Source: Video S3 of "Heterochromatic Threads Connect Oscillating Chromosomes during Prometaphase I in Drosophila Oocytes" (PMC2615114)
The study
The authors film living Drosophila melanogaster oocytes in meiosis I to follow chromosomes, in particular achiasmate ones (homologs that have not recombined and so are not held together by chiasmata). The 4th chromosomes are always achiasmate.

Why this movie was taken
It belongs to the set of oocytes followed through early prometaphase I (germinal vesicle breakdown and spindle assembly). The oocyte is FM7/X: the balancer FM7 suppresses X recombination, so the X chromosomes are achiasmate too; it carries no meiotic mutation. The approximately stage 13 oocyte was dissected into halocarbon oil and injected with OliGreen (labels DNA) and rhodamine-tubulin (labels spindle microtubules). Only the DNA channel is shown, in grey, as a single panel; the spindle is not visible here. Each frame is a confocal maximum projection of 10 planes 1 µm apart, about 40 s between frames, at 23–24°C. The printed clock runs from 0.00 to 85.51 min. No scale bar is given.

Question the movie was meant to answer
How are the chromosomes arranged over time in an oocyte with achiasmate X chromosomes, and does any chromosome change position relative to the others?

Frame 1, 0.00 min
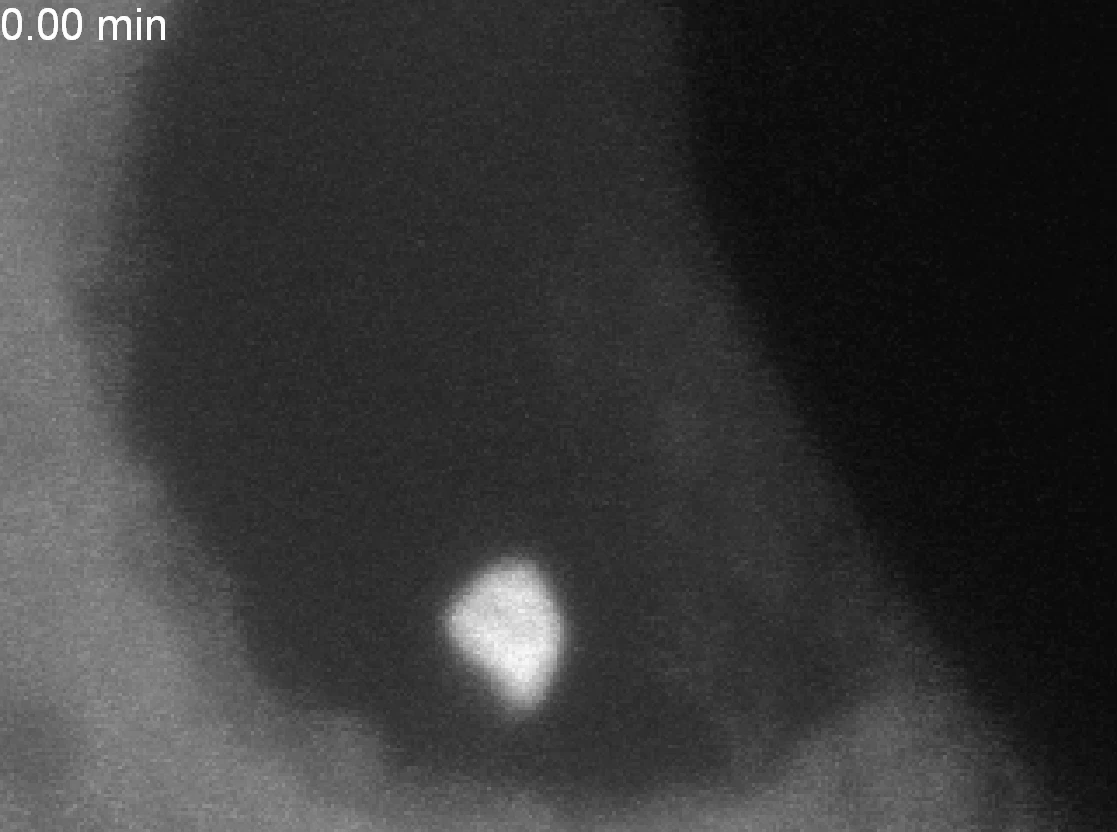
The oocyte is leaving prophase I arrest, with all its chromosomes still packed into one karyosome inside the germinal vesicle, its very large nucleus. OliGreen shows a single compact, slightly angular DNA mass lying off-centre, in a broad dark area that excludes the brighter cytoplasm. The border still looks sharp, but the envelope is probably already leaking: in the tubulin channel of this same oocyte, shown in a companion movie, tubulin is about 1.5 times brighter in the nucleus than in the cytoplasm. In worm oocytes, soluble tubulin concentrates in the nuclear volume during germinal vesicle breakdown [PMC11222656].

Drosophila oocytes have no centrosomes at this stage. From other work, once the envelope breaks down, microtubules gather around the chromosomes, and motors and bundling proteins shape them into a bipolar spindle. Chiasmata hold recombined homologs together so that they resist the pull toward opposite poles. Here the 4ths, and the Xs because of FM7, lack that link and depend on heterochromatic pairing to find opposite poles. The large autosomes should mostly be chiasmate.

The experiment asks whether these unlinked chromosomes leave the main mass and shift position as the spindle forms. None is separate yet: X, 4th and autosomes cannot be told apart within the karyosome, so this frame is the baseline. The spindle is not shown in this movie, so spindle forces must be inferred from DNA movement.

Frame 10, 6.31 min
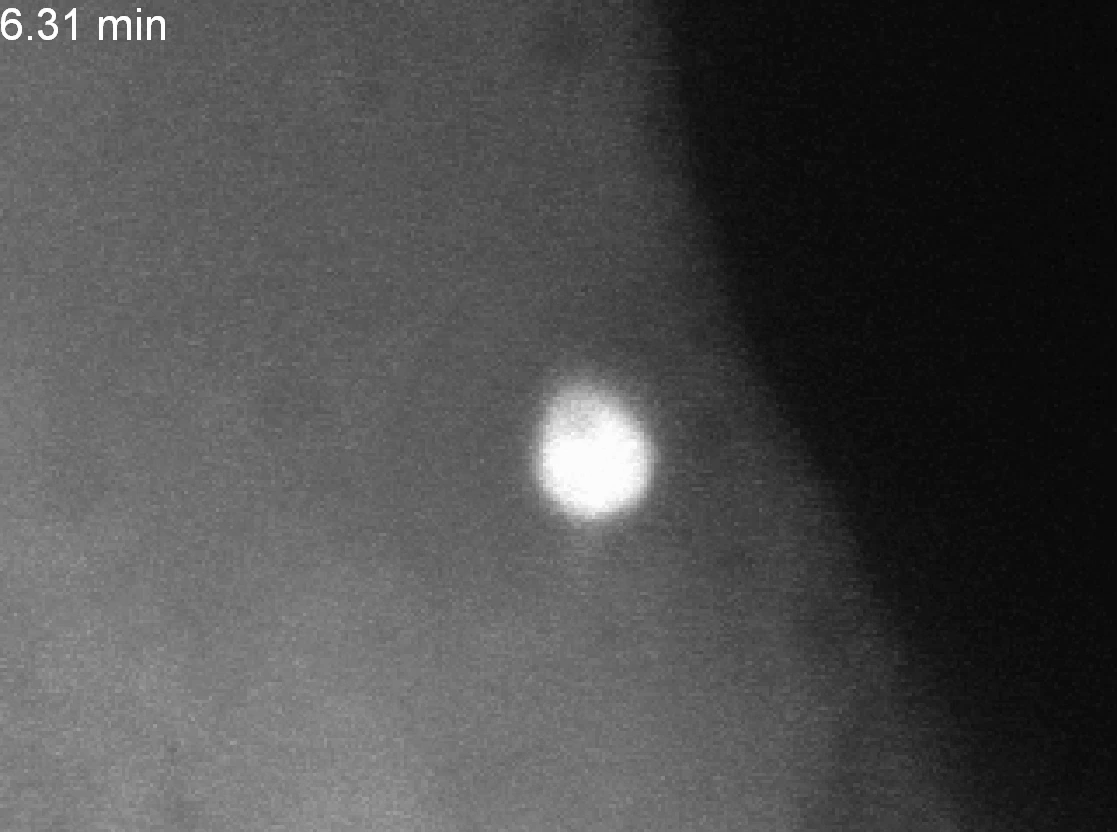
The oocyte breaks down its germinal vesicle here, leaving prophase arrest for prometaphase I. The nuclear space fills with OliGreen-bright cytoplasm gradually from the start: it has about 40% of the cytoplasmic brightness at first, half by 2 min and three quarters by about 6 min. Its border stays visible until about 2 min, blurs by 2.8 min, and between 4 and 6 min disappears as cytoplasm mixes through. From other work, Cdk1 drives this disassembly, giving spindle factors access to the chromosomes.

The karyosome stays in one piece but loses its angular corners, becoming rounder, and its OliGreen signal rises. Tighter packing, better dye access or a change in focus could each explain the rise. Mostly after 2.8 min, the whole mass moves toward the nearby oocyte cortex, probably carried by inflowing cytoplasm. Microtubule forces are an unlikely cause, because in the companion tubulin movie of this oocyte no bundles are visible beside the DNA yet. No chromosome has clearly separated; a very faint wisp beside the mass is too weak to call one.

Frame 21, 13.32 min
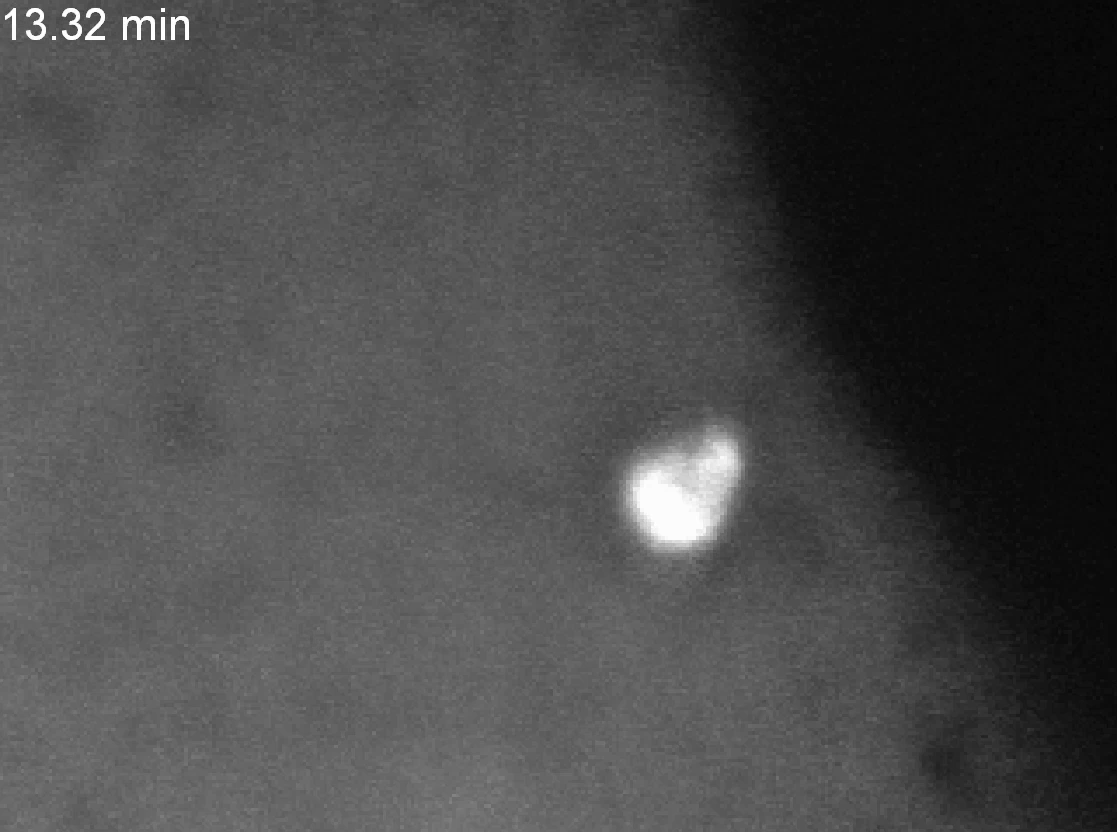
The karyosome begins to lose its single-body form as the oocyte enters prometaphase, probably as the first microtubules around the chromosomes pull on them. By 8.4 min the DNA mass tapers at one end, and over the next few minutes that end swings toward the cortex, so the mass turns as well as changing shape. From about 10.5 min a dimmer cleft opens within it, and by 13.3 min a smaller lobe projects cortexward, still joined to a brighter, bulkier body. Loosened chromosome packing would explain the cleft, though the mass turning in depth could also expose an existing unevenness.

The lobe may contain the achiasmate Xs, but an autosomal arm fits equally well, and no distinct 4th is visible. The mass and oocyte edge shift together, so this is mostly whole-oocyte drift. The OliGreen rise noted at 6.31 min falls within one frame along with the cytoplasmic signal, so it was probably a detection or focus effect rather than compaction.

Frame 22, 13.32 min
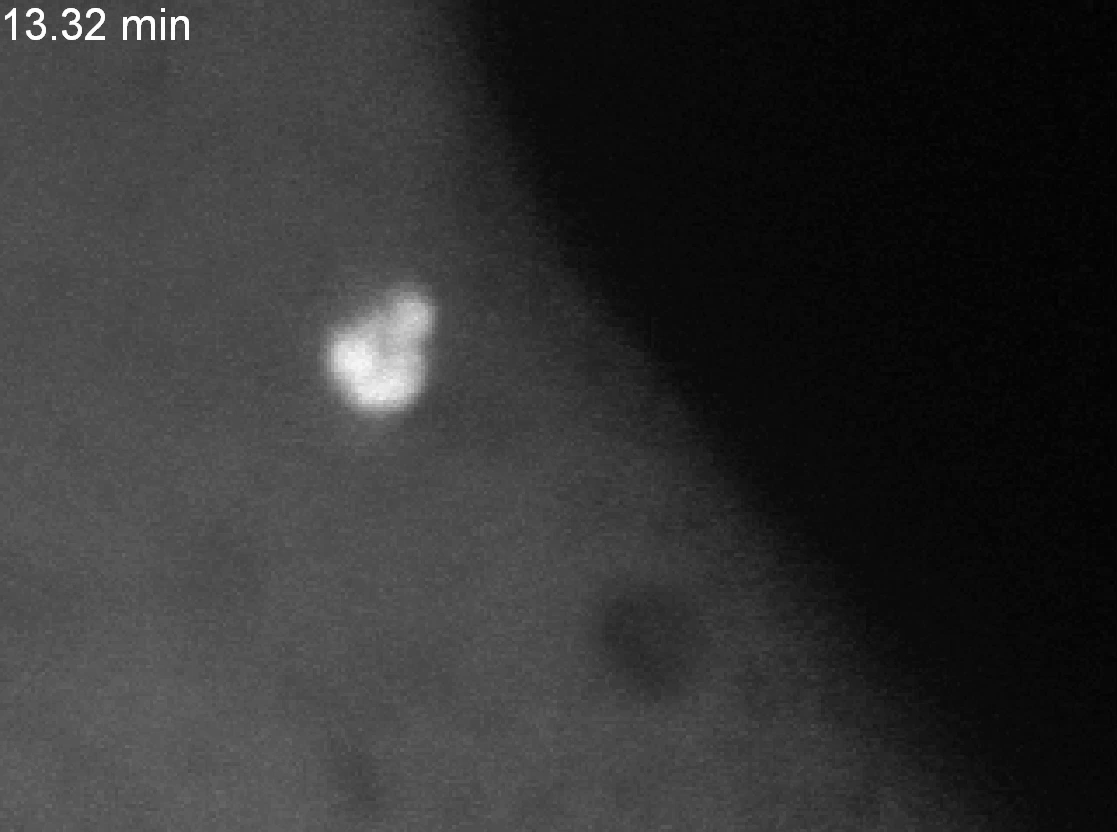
The chromosomes have not measurably rearranged here. The printed clock stays at 13.32 min, and the DNA, oocyte edge and a dark cytoplasmic inclusion all shift by the same amount, so the field was probably re-centred and the chromosomes kept their place in the oocyte. The real time between the two frames is unknown.

The dimmer signal does reveal more of the opening karyosome. The bulky body, previously too bright to show internal detail, now resolves into two broad, joined lobes, with the smaller cortexward lobe still connected beside them and the cleft in the same place. This supports real unevenness in chromosome packing, and the body's earlier uniformity was probably detector saturation. The lobes may be different chromosome pairs starting to loosen from one another, but DNA staining alone cannot identify the Xs or autosomes. No 4th chromosome is clearly separate; the faint haze beside the body is too weak to count as one.

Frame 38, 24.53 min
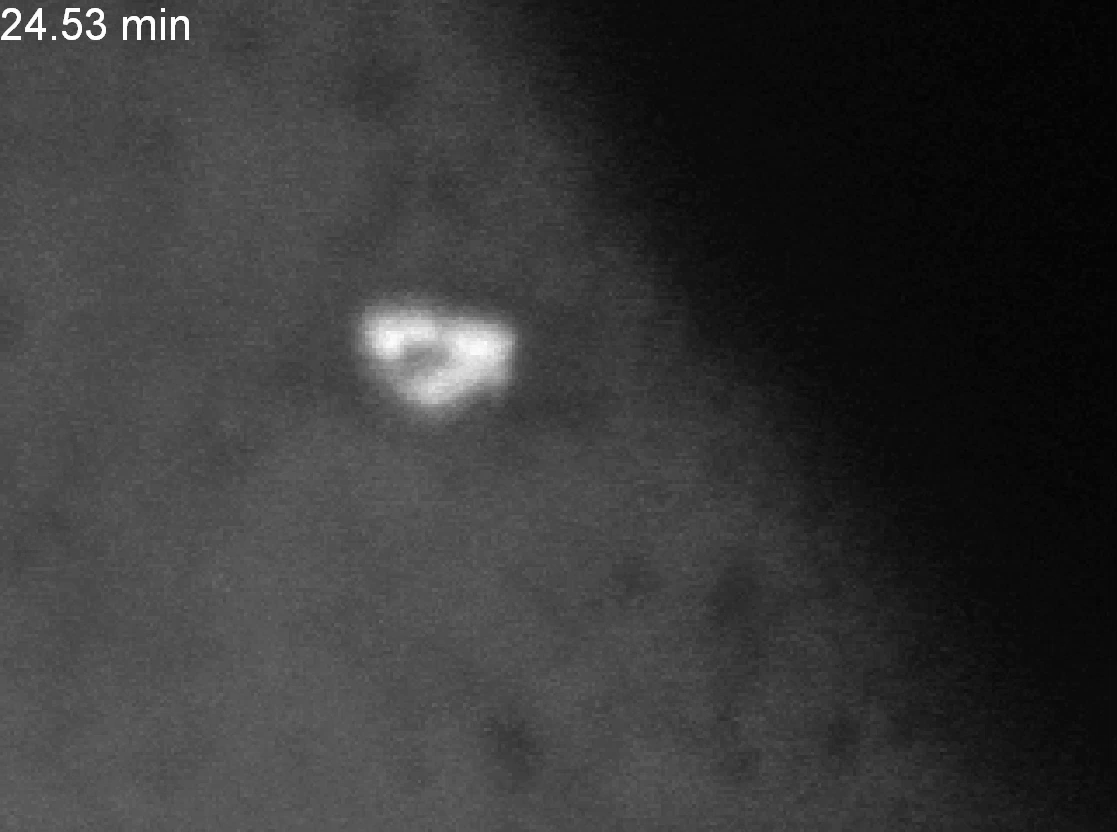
The chromosomes are rearranging within a still-connected mass, first drawing together and then opening out along one axis as the spindle becomes bipolar. The cortexward lobe seen at 13.32 min folds back against the body, leaving a blocky, multi-lobed cluster by about 19 min. Its retreat weakens the idea that it was an achiasmate X already leaving.

The faster change comes next: by 21 min a different part of the mass bulges toward the cortex, and by 22.4 min the DNA surrounds a dim central gap. At 24.53 min it forms a wedge-shaped ring, roughly 40% longer along this axis than the mass was at 13.32 min. The companion tubulin movie of the same oocyte explains the timing. Microtubules already taper to a point on the cortexward side by about 13 min, but on the interior side they stay splayed in separate bundles until about 21 min and come together into one pole by about 24.5 min. Microtubule bundles also run through the gap. The stretching is therefore probably the chromosomes coming under tension from two poles instead of one well-formed pole, although tilting of the mass may contribute. No X or 4th has separated.

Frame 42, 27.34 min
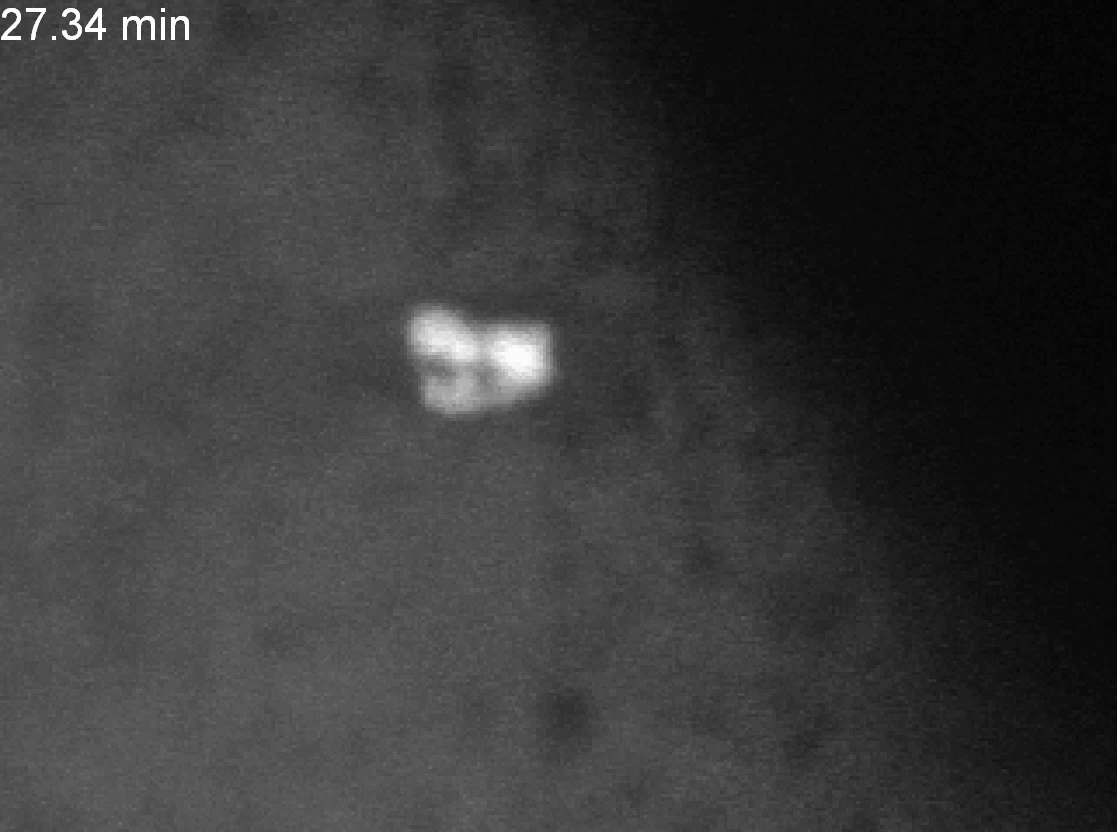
The chromosomes keep shifting against one another without coming apart, and the mass gains no more length. The ring's gap narrows to a slit by about 26 min, lying roughly along the long axis, and reaches toward the interior-facing side. In the last 40 s a notch cuts in beside it, so the DNA now resolves into a bright compact lobe nearest the cortex, a bright interior arm and a dimmer third lobe, all still linked.

These are probably chromosome pairs or arms loosening from each other as microtubules pull between them, though rotation in depth could change the outline similarly. The spindle keeps two focused poles and a similar length in the companion tubulin movie, while the DNA is slightly shorter than at 24.53 min; this fits chromosomes adjusting within an established axis. Cytoplasmic inclusions and the oocyte edge shift in the same general direction, so the cortexward displacement is mostly drift. No X or 4th can be identified, and none has left the mass.

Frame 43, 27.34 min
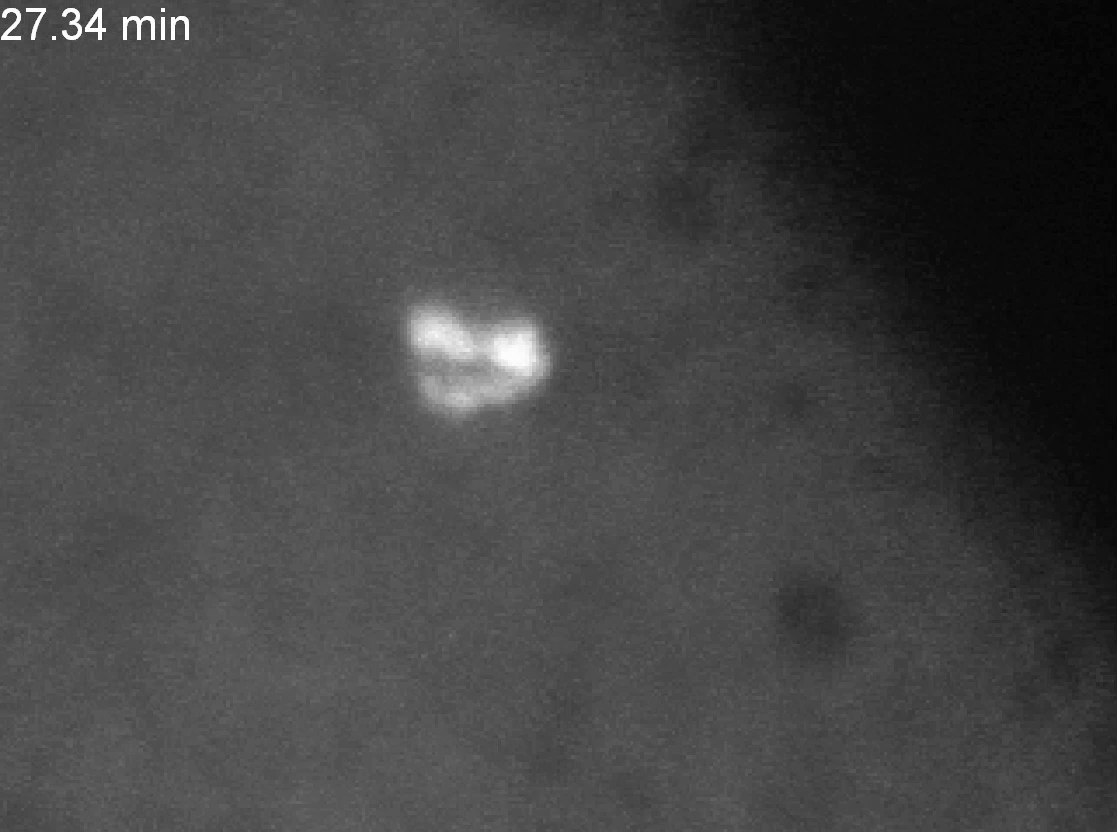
The chromosomes keep essentially the arrangement they had before. The bright cortexward lobe, the bright interior arm and the dimmer third lobe stay linked at nearly the same overall length, so no new separation has taken place. The third lobe now reads as a curved band running into the cortexward lobe, with the slit lying between it and the interior arm. The V-shaped notch between the two bright lobes persists. That these features survive a changed view supports real loosening between chromosome pairs or arms, although the softer DNA outline makes finer differences unreliable.

The chromosomes look farther from the oocyte edge, but this is probably not migration inward. The printed clock has not advanced, and the edge and visible cytoplasmic inclusions have changed markedly, as expected if the stack was refocused and re-centred. The elapsed time is therefore uncertain. No X or 4th can be identified, and none has left the mass.

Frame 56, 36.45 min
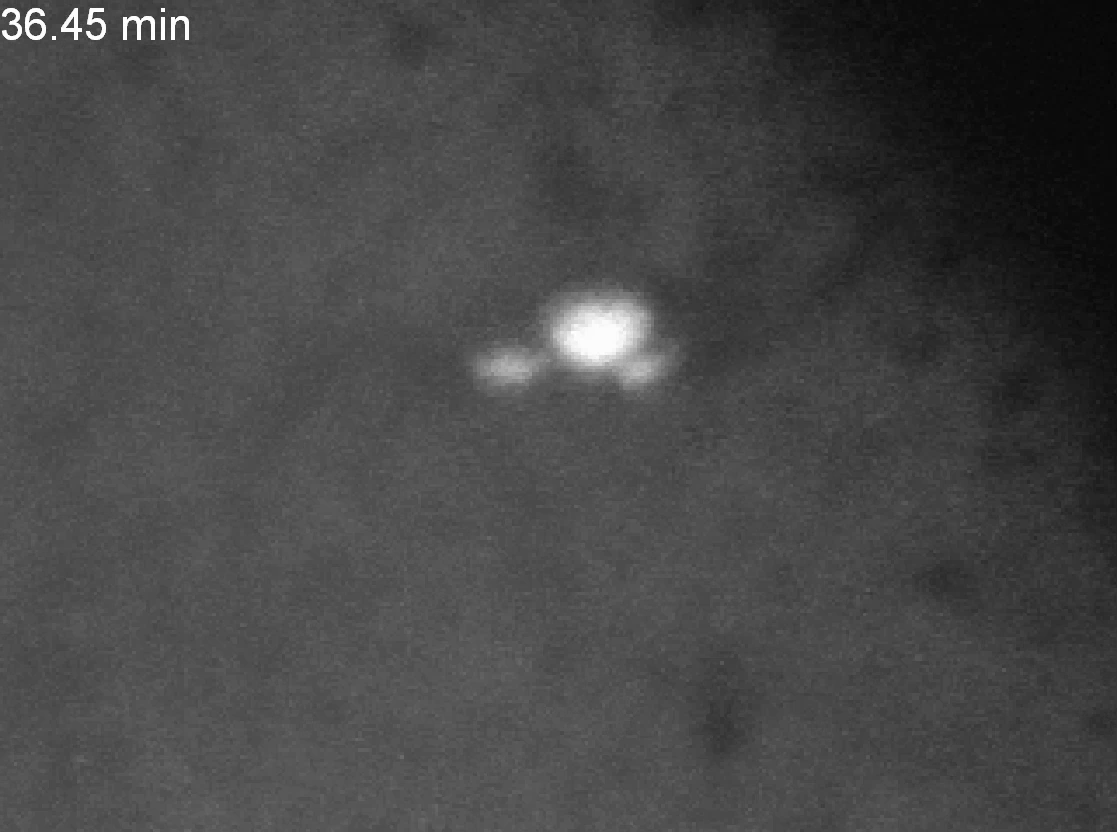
The oocyte now appears to be moving one homolog pair toward opposite spindle poles while the other chromosomes gather between them. The dimmer third lobe, a continuous band at 28.7 min, is cleft in two by 30.1 min. Its halves move apart mainly after 31.5 min, and by 36.45 min two small DNA bodies flank a bright, rounded central mass. The interior body has moved farther and keeps only a faint link, while the cortexward one still touches the mass.

The pair is probably X and FM7: with no chiasma to resist poleward pull, they can leave early. The two are similar in size and look large for 4ths, though DNA staining cannot prove identity. The central mass would then be mostly chiasmate autosomes, held together under tension. It rounds up abruptly after 35 min, by compaction or by a bar turning end-on.

The third lobe I read as loosening pairs or arms was therefore probably this X pair, still together. The outward movement suggests a bipolar axis, though the spindle itself is unseen.

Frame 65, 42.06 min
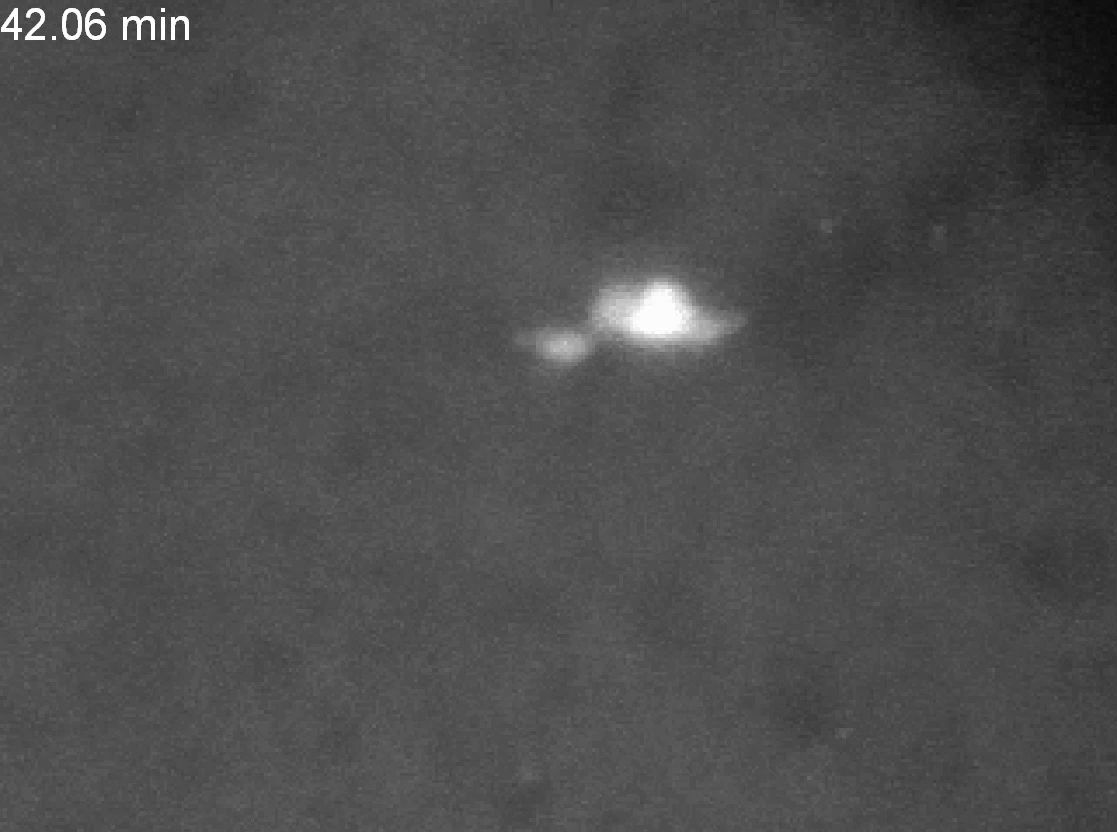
The probable X-FM7 pair stays on opposite sides of the autosomes, but its separation is adjustable rather than steadily growing. The two bodies move apart until about 37.9 min, when the cortexward one almost clears the central mass. They draw back in by 39.3 min, then spread again to end only slightly farther apart than at 36.45 min. Such back-and-forth movement fits unlinked homologs moving on a dynamic spindle. Tilting of the whole spindle cannot account for it: the DNA array shortens by almost a fifth, while in the companion tubulin movie the spindle of this oocyte changes length by only a few percent.

Both bodies also become drawn out, each tapering away from the mass. Poleward pull at the centromere would do this, since X centromeres lie near one chromosome end; a 4th overlapping the tip is another possibility.

The central mass stops being round: from 39.3 min a dimmer lobe emerges on its interior-facing side, partly cleft from the brighter part by 40.7 min. Its earlier rounding was therefore probably overlap or end-on orientation more than lasting compaction. The lobes may be separate autosomal bivalents, but no distinct 4th can be confirmed.

